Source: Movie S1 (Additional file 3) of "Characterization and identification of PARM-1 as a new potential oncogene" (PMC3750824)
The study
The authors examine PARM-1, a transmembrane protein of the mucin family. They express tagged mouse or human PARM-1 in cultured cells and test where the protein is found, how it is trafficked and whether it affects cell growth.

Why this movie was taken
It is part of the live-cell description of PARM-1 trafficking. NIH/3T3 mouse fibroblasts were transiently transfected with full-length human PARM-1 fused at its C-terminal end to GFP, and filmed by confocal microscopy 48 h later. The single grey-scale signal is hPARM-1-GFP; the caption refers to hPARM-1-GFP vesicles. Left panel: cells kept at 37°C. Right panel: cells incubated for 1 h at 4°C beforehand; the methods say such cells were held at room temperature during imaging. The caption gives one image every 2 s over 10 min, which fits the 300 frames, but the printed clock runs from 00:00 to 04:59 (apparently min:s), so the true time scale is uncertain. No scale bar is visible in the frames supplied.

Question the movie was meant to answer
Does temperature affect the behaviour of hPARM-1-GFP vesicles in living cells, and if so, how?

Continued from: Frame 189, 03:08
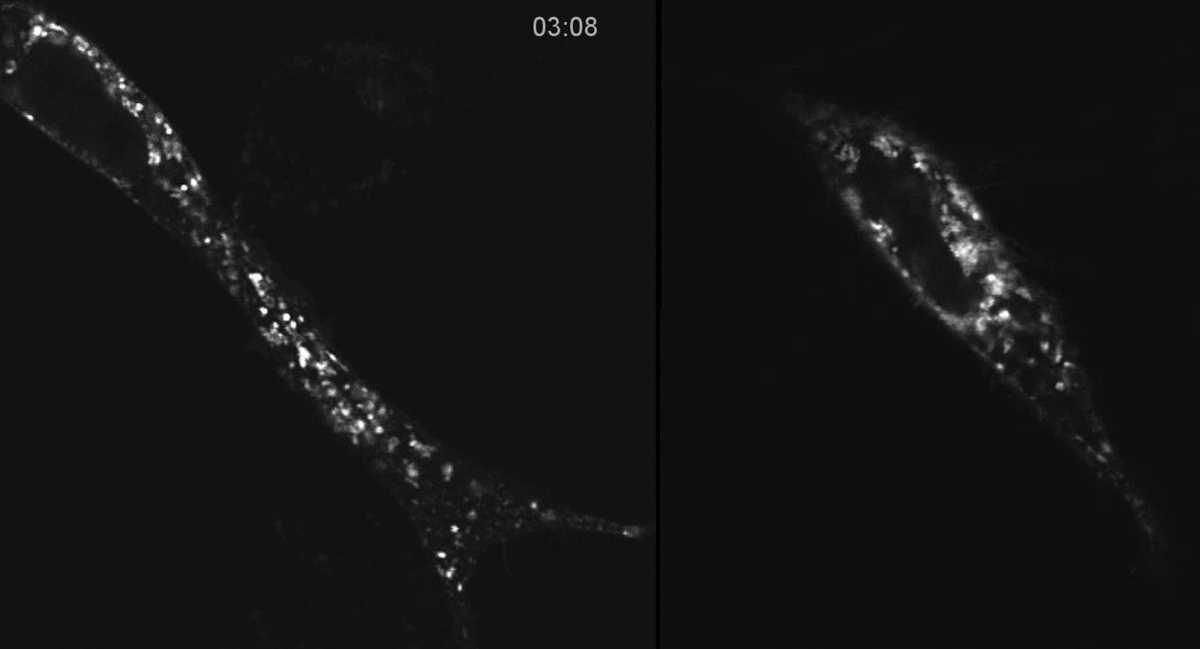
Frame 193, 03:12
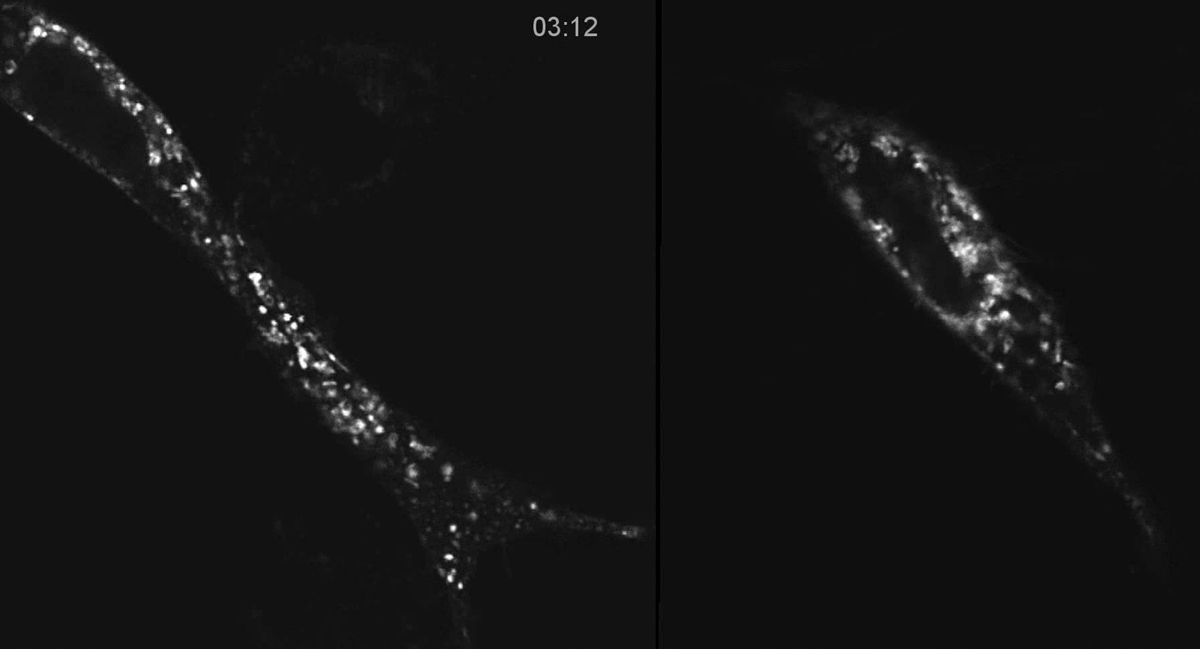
The pre-chilled fibroblast moves no PARM-1 carriers appreciably over this short interval. Its perinuclear clusters, nuclear margin and tail puncta sway slightly together and then return, keeping their mutual spacing. Motors acting on separate vesicles would not shift everything alike, so this is probably stage or registration jitter rather than transport. Even the rod-shaped compartment and the round punctum on the tail side of the nucleus keep their shape and relative positions, as expected for restrained carriers, although so few time points could also fall within an ordinary pause.

At 37°C, the fibroblast is also mostly in a quiet phase. One punctum in the lower branch holds its place, then steps slightly across the branch at the end, closer in line with its neighbours. A brief motor step or local jostling could cause this, and no fusion is evident. The fork punctum, large vesicles and lengthwise streak in the narrow body stay nearly in place, so warm carriers too spend long periods parked, and this interval alone adds little to the temperature contrast.

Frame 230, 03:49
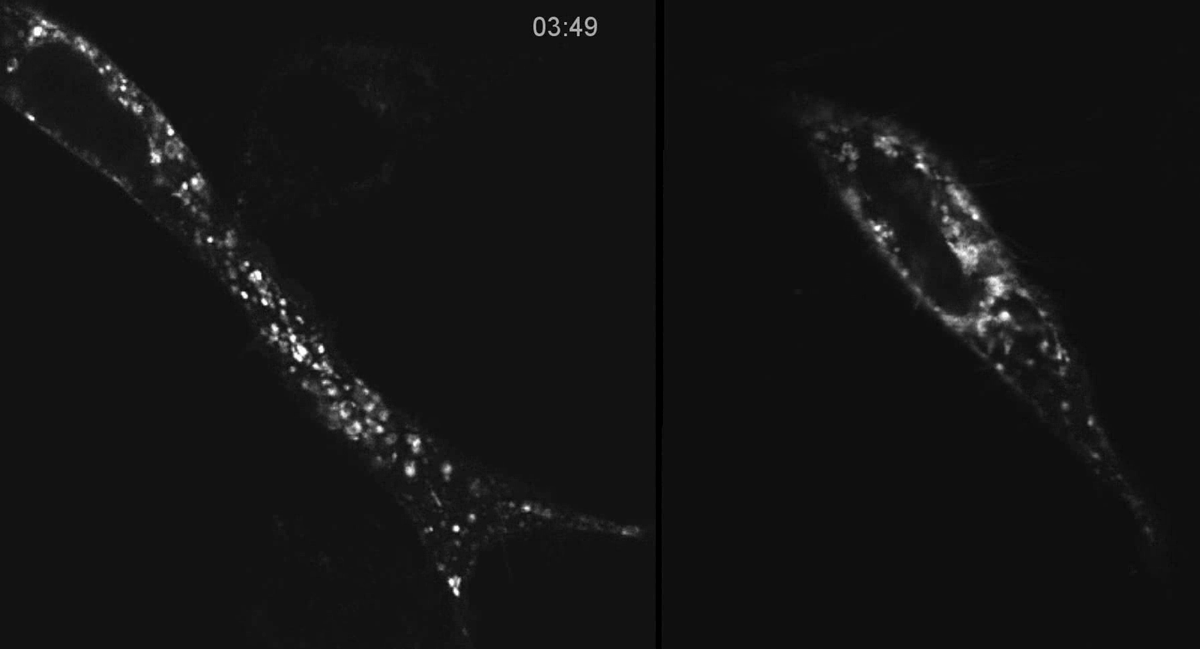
The 37°C fibroblast is gathering PARM-1 carriers at the end of the lower branch. Three separate puncta draw together in the first half of the interval, then stay as one tight, changing cluster, while the fork punctum remains parked. Outward, probably kinesin-driven delivery followed by tethering would explain this. Fusion is possible, but the cluster's uneven outline suggests at least partly distinct carriers.

Near the fork, a thin PARM-1 rod that lay close against the underside of a large vesicle slips away from it at about 03:24, keeps its length, and then moves slowly away from the nucleus, swinging toward the branch. It is probably a tubular carrier leaving that vesicle along a curved microtubule, although it may only have been lying beside it.

In the narrow body, the lengthwise streak becomes beaded, briefly reappears, then is lost among puncta. This weakens my earlier preference for a stable tubule: repeated tubulation, fission or a shifting file of puncta all fit. Large vesicles still barely travel.

In the pre-chilled cell, perinuclear compartments hold, but one punctum moves away from a cluster toward the tail over about a dozen frames (03:34–03:46), then stops. The cell as a whole rearranges no faster than at the start, so this shows residual, slow transport rather than recovery.

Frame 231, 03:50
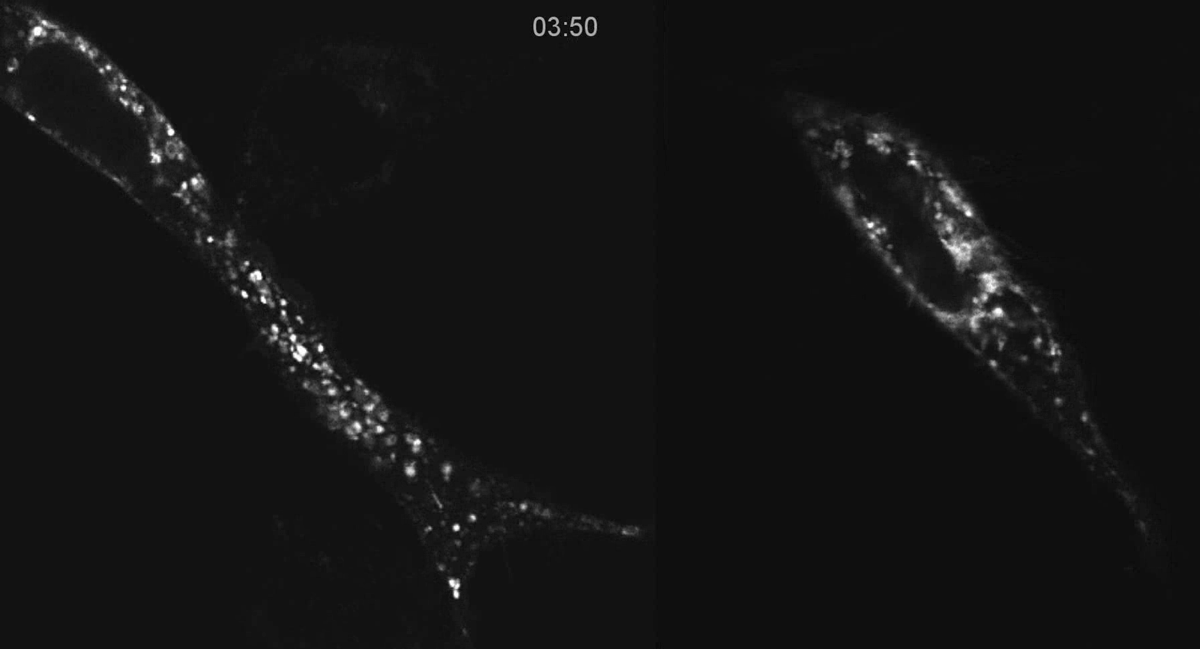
The pre-chilled fibroblast has not moved its PARM-1 carriers in this single step; the whole cell is displaced sideways together. The rosette-like cluster near one end of the nucleus, the puncta along both nuclear margins, the dense perinuclear mass and the tail puncta all shift by about the same amount and keep their shapes and spacing. Motors pulling on separate vesicles, or a crawling fibroblast, would not carry every compartment equally in one step. The gap between the two panels also closes at this moment, so the shift almost certainly comes from how the panel was placed or registered. It should not be read as recovery of transport at room temperature.

At 37°C, the fibroblast keeps its branch-end cluster, fork punctum and large vesicles nearly in place, and the thin PARM-1 rod near the fork persists with little change. One step is too short to distinguish a pause from lasting tethering, so the temperature contrast is unchanged.

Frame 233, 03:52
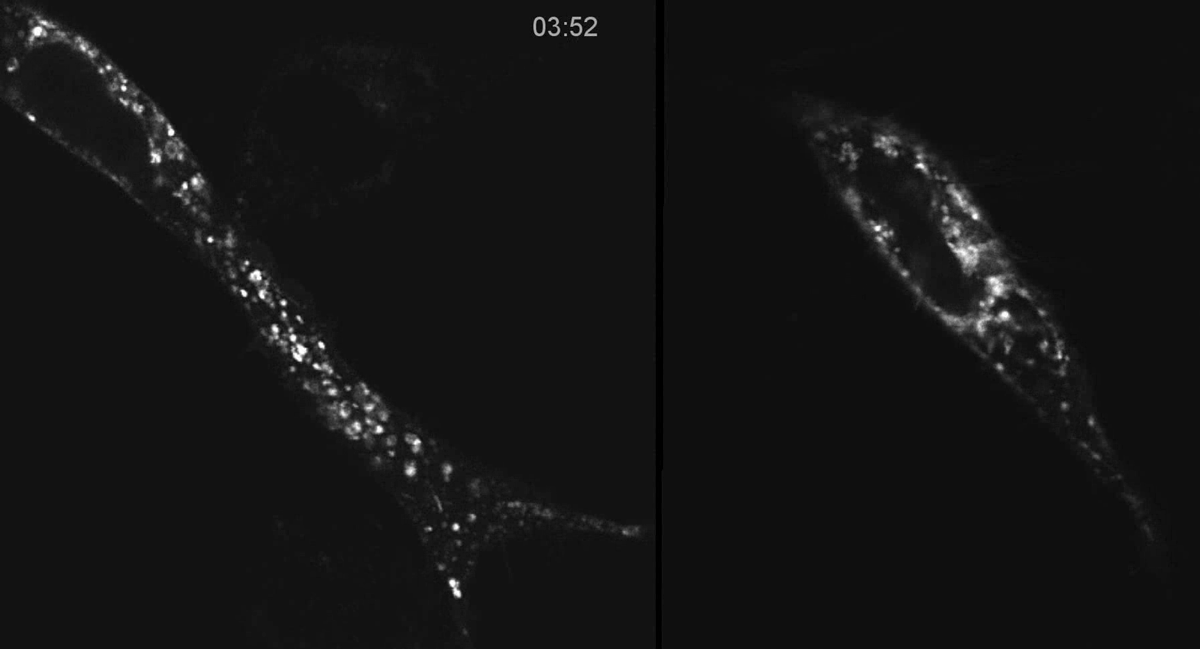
The pre-chilled fibroblast again moves as one piece rather than transporting its PARM-1 carriers. The whole cell returns sideways by about the amount it shifted before, and the gap between the panels reopens with it. The rosette-like cluster, the puncta along both nuclear margins, the dense perinuclear mass and the bright punctum at the tail side of the nucleus keep their shapes and spacing. This reversal supports the registration explanation and gives no sign of recovered motility.

At 37°C, the fibroblast's large vesicles, fork punctum and branch-end cluster stay parked, and the cluster changes only slightly in outline, so its carriers remain held together. The thin rod near the fork looks a little shorter and slightly farther from the nucleus, consistent with a tubular carrier still creeping along its track, or tilting in depth. The bright punctum at the base of the thin process ends its pause: within two steps it dims sharply and what remains lies closer to the cell body, beside a fainter neighbour. It has probably resumed its inward movement while also leaving the focal plane; loss of PARM-1 would not be this fast.

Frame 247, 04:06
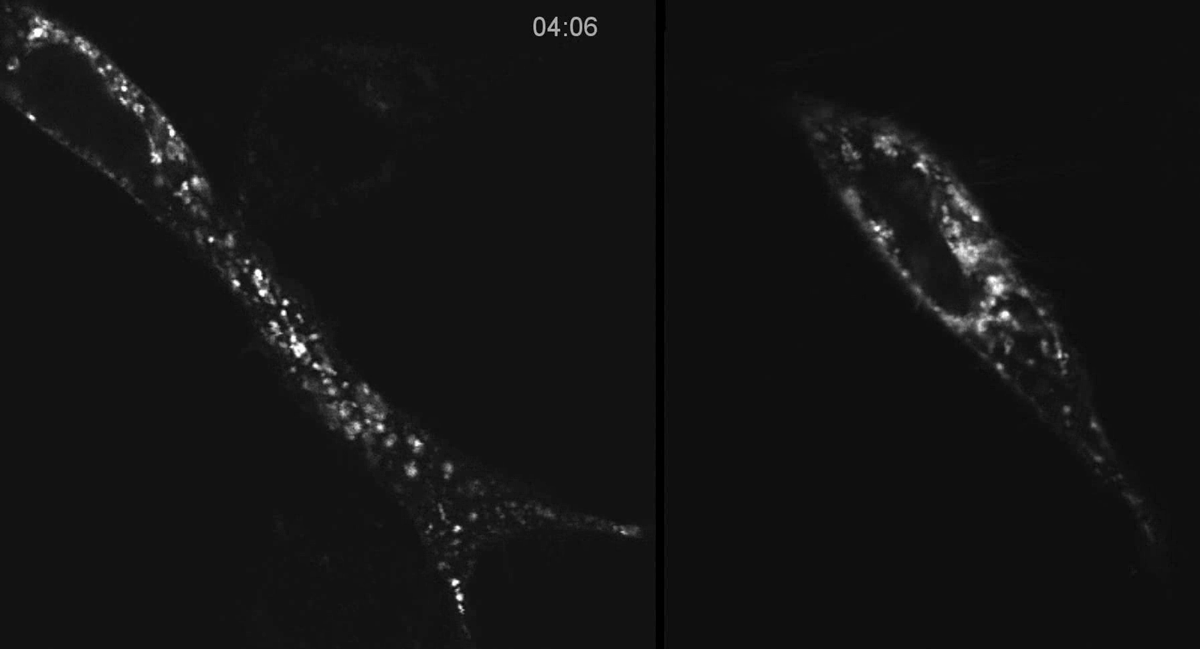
The 37°C fibroblast is spreading its gathered PARM-1 carriers out along the lower branch. The tight cluster at the branch end lengthens gradually and finishes as a single file of distinct puncta extending farther from the nucleus. Complete fusion is therefore unlikely, and earlier contact looks more like temporary tethering or queuing. Kinesin probably draws carriers outward at different times along a shared microtubule bundle, although fission of a fused compartment is not excluded.

Near the fork, the thin PARM-1 rod creeps farther outward, lengthens late and ends close to the fork punctum, looking more broken. A tubular carrier being stretched, or beginning to divide, would fit, but no separation is clear. The large vesicles keep their places; their softer rims at the end, along with the fork punctum's dimming, probably reflect a slight focus change rather than PARM-1 loss.

In the pre-chilled cell, perinuclear compartments hold and tail puncta shift only locally, so directed transport remains much clearer in the warm cell.

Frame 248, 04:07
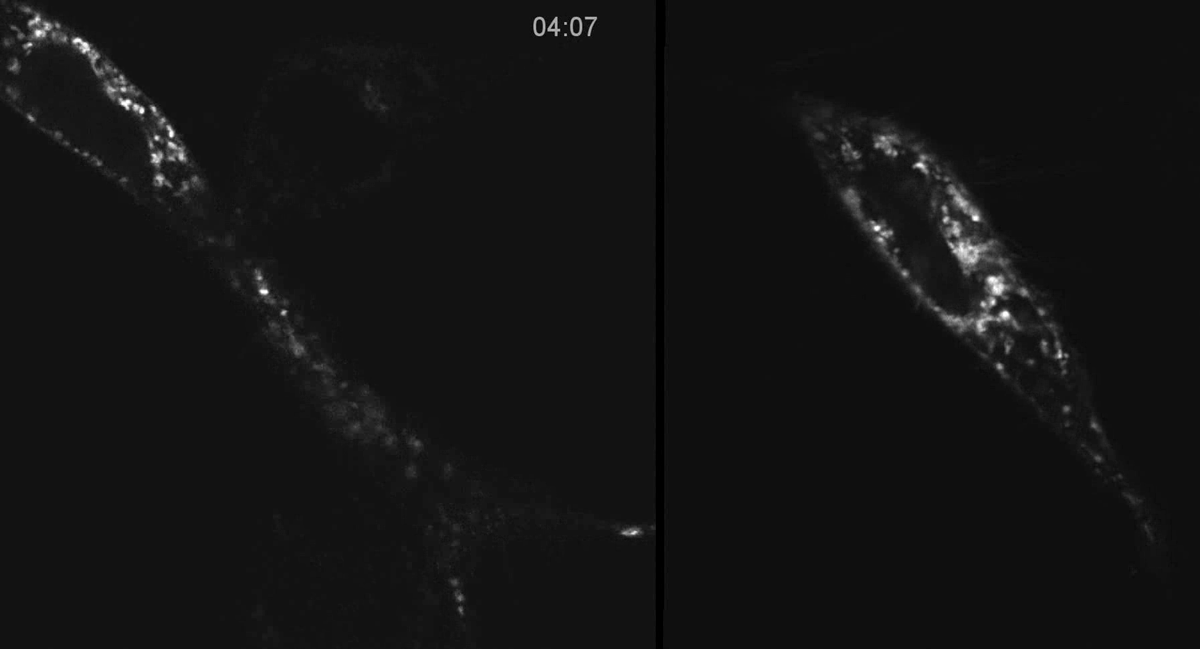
The 37°C fibroblast has probably not redistributed its PARM-1 carriers; a different depth of the cell is again being sampled, much as in the brief excursion near 02:00. Within one step the large vesicles along the narrow body and near the fork blur and dim but keep their places, and the file in the lower branch fades with its spacing intact. Meanwhile puncta along both nuclear margins sharpen. Transport or degradation could not do all this at once, so the loss of the thin rod near the fork says nothing about whether it divided.

PARM-1 at the far end of the thin process brightens while carriers nearer its base disappear. A newly arrived carrier is possible, but the end of the process probably lies at a different height. My earlier picture of a plane simply passing above a thin periphery was therefore too simple.

The pre-chilled cell's PARM-1 compartments keep their arrangement, so the temperature contrast is unchanged.

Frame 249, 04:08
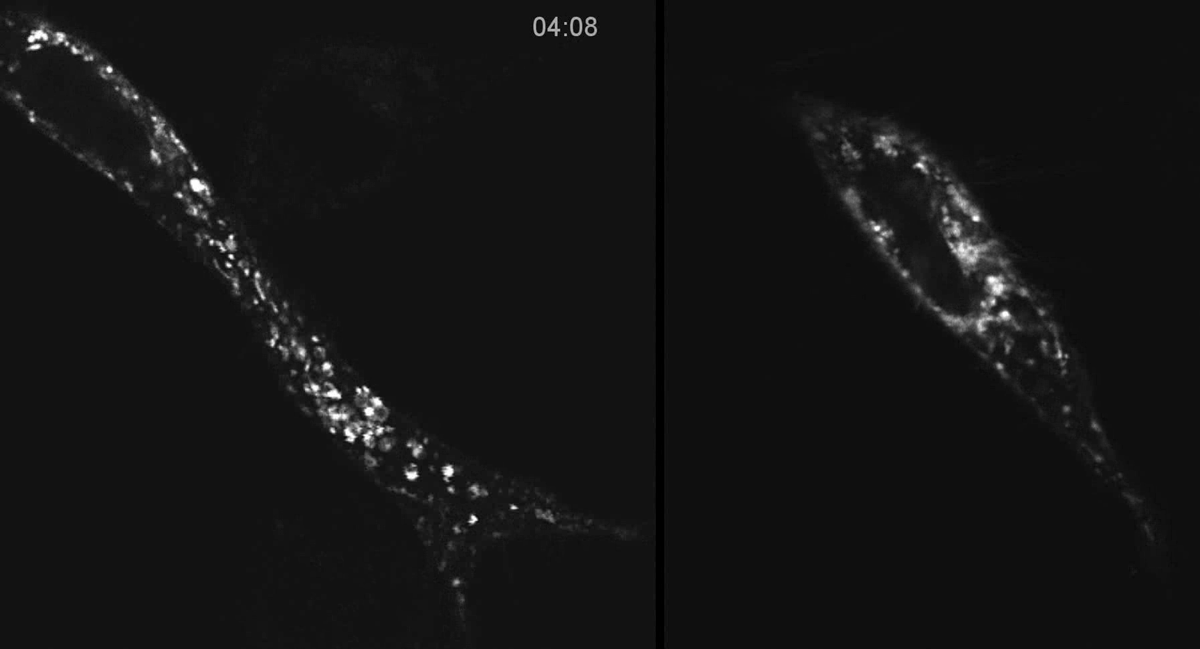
The 37°C fibroblast still holds its PARM-1 carriers, and they are now seen at a depth close to the one sampled before 01:58. In one step the large vesicles regain sharp rims and bright patches along the narrow body and near the fork, which transport or synthesis could not achieve. One vesicle near the base of the thin process, dim ever since 02:00, returns to about its earlier brightness in nearly the same place, and a rimmed body beside it reappears. These vesicles therefore stayed put for over two minutes of clock time while out of view, which strengthens the case that large compartments are held in place.

The bright PARM-1 signal at the far end of the thin process disappears in the same step, which favours a height difference there over a newly arrived carrier. The file in the lower branch also fades to one clear punctum, so carriers there probably lie at a slightly different level and need not have left.

Thin lengthwise PARM-1 streaks are visible in the narrow body, one beside a row of puncta. Tubules or single-file carriers therefore still lie along the cell axis, but they cannot be matched to earlier streaks across the gap.

The pre-chilled cell's PARM-1 compartments keep their arrangement, so the temperature contrast is unchanged.

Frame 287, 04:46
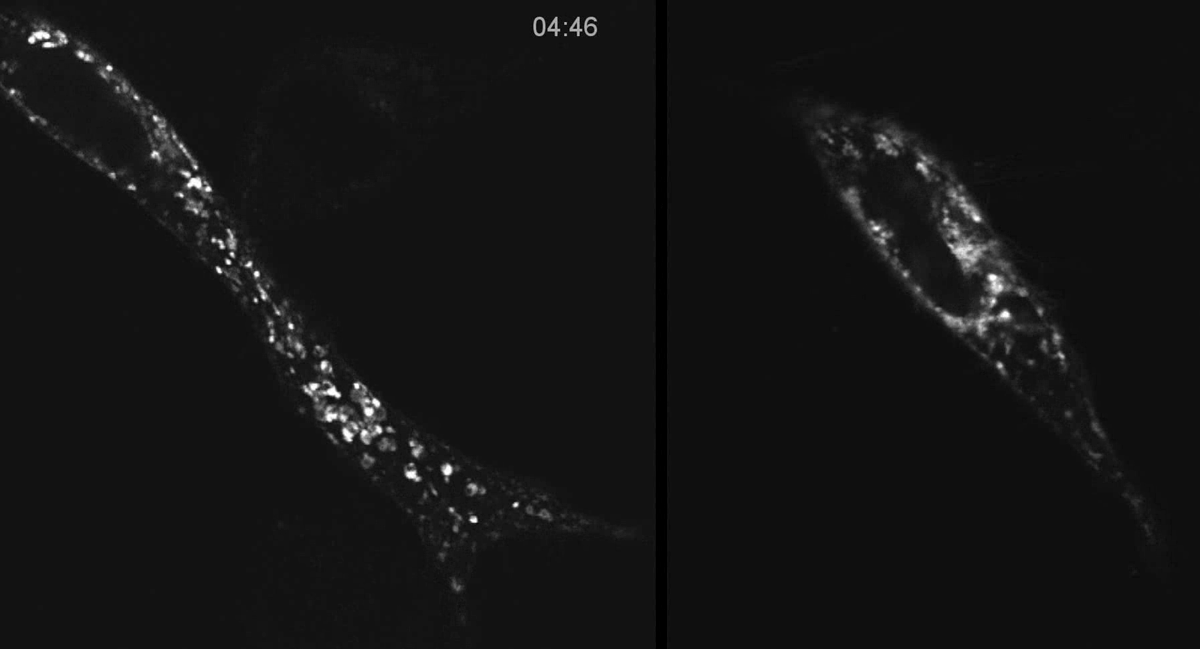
The 37°C fibroblast keeps passing small PARM-1 carriers between large vesicles that hardly travel. Near the fork, a punctum just beneath one large vesicle moves off toward the nucleus, pauses between the two, and by about 04:29 rests against the neighbouring large vesicle. This is a candidate for cargo exchange between late compartments, although contact need not mean fusion. Meanwhile a thin rod with a bright spot on it creeps outward from the cell margin and comes to rest close to the parked fork punctum by about 04:30, probably a tubular carrier moving along its track.

In the narrow body, the lengthwise streak beside a row of puncta persists briefly, then gives way to separate puncta, which keep changing spacing along the same axis. Fission of a tubule could produce this, but so could retraction or a shifting file of carriers. In the large cluster, a bright PARM-1 spot persists where two rimmed vesicles touch. It may be a docked small carrier or overlapping membranes; both vesicles keep separate outlines, so full fusion is not seen.

In the pre-chilled cell, perinuclear compartments hold. Some tail puncta shift or dim locally, with no clear long run, so transport has not visibly recovered.

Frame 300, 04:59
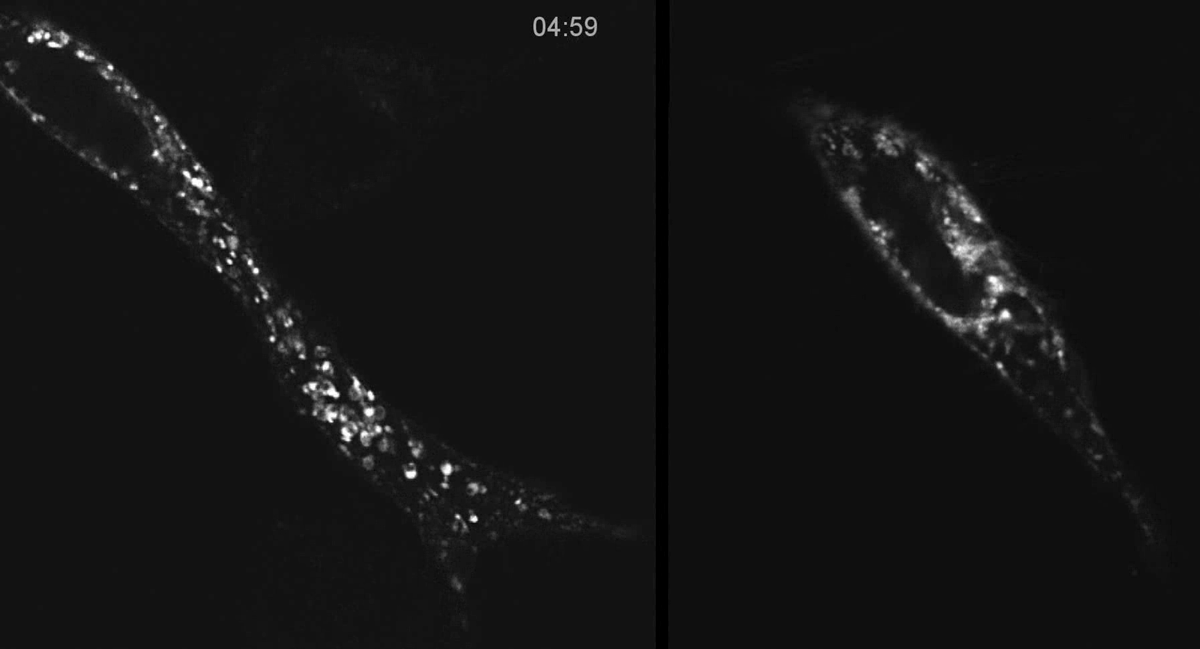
The 37°C fibroblast ends the movie still moving small PARM-1 carriers around nearly stationary large vesicles. In the large cluster the bright spot between two touching vesicles is still there at the end, so it is lastingly docked or is part of a vesicle's own membrane. A smaller spot beside it shifts onto the neighbouring vesicle and then fades, which fits a small carrier arriving and spreading its membrane, sinking out of focus, or moving on. At the cluster's nucleus-facing edge, a PARM-1 spot becomes drawn out and tapered, with a fine thread arching from it toward a punctum along the cluster's side; it may be a tubule pulled from the vesicle beneath, or a carrier sliding past. Both vesicles keep their outlines, so fusion is not shown.

In the pre-chilled cell, perinuclear compartments hold and tail puncta shift only locally. Across the movie, cooling is therefore associated with restrained transport, with only rare, short directed movements in the tail and no recovery. Slowed motors or lost microtubules could each explain this, but neither is imaged, and one cell per condition cannot exclude cell-to-cell differences.

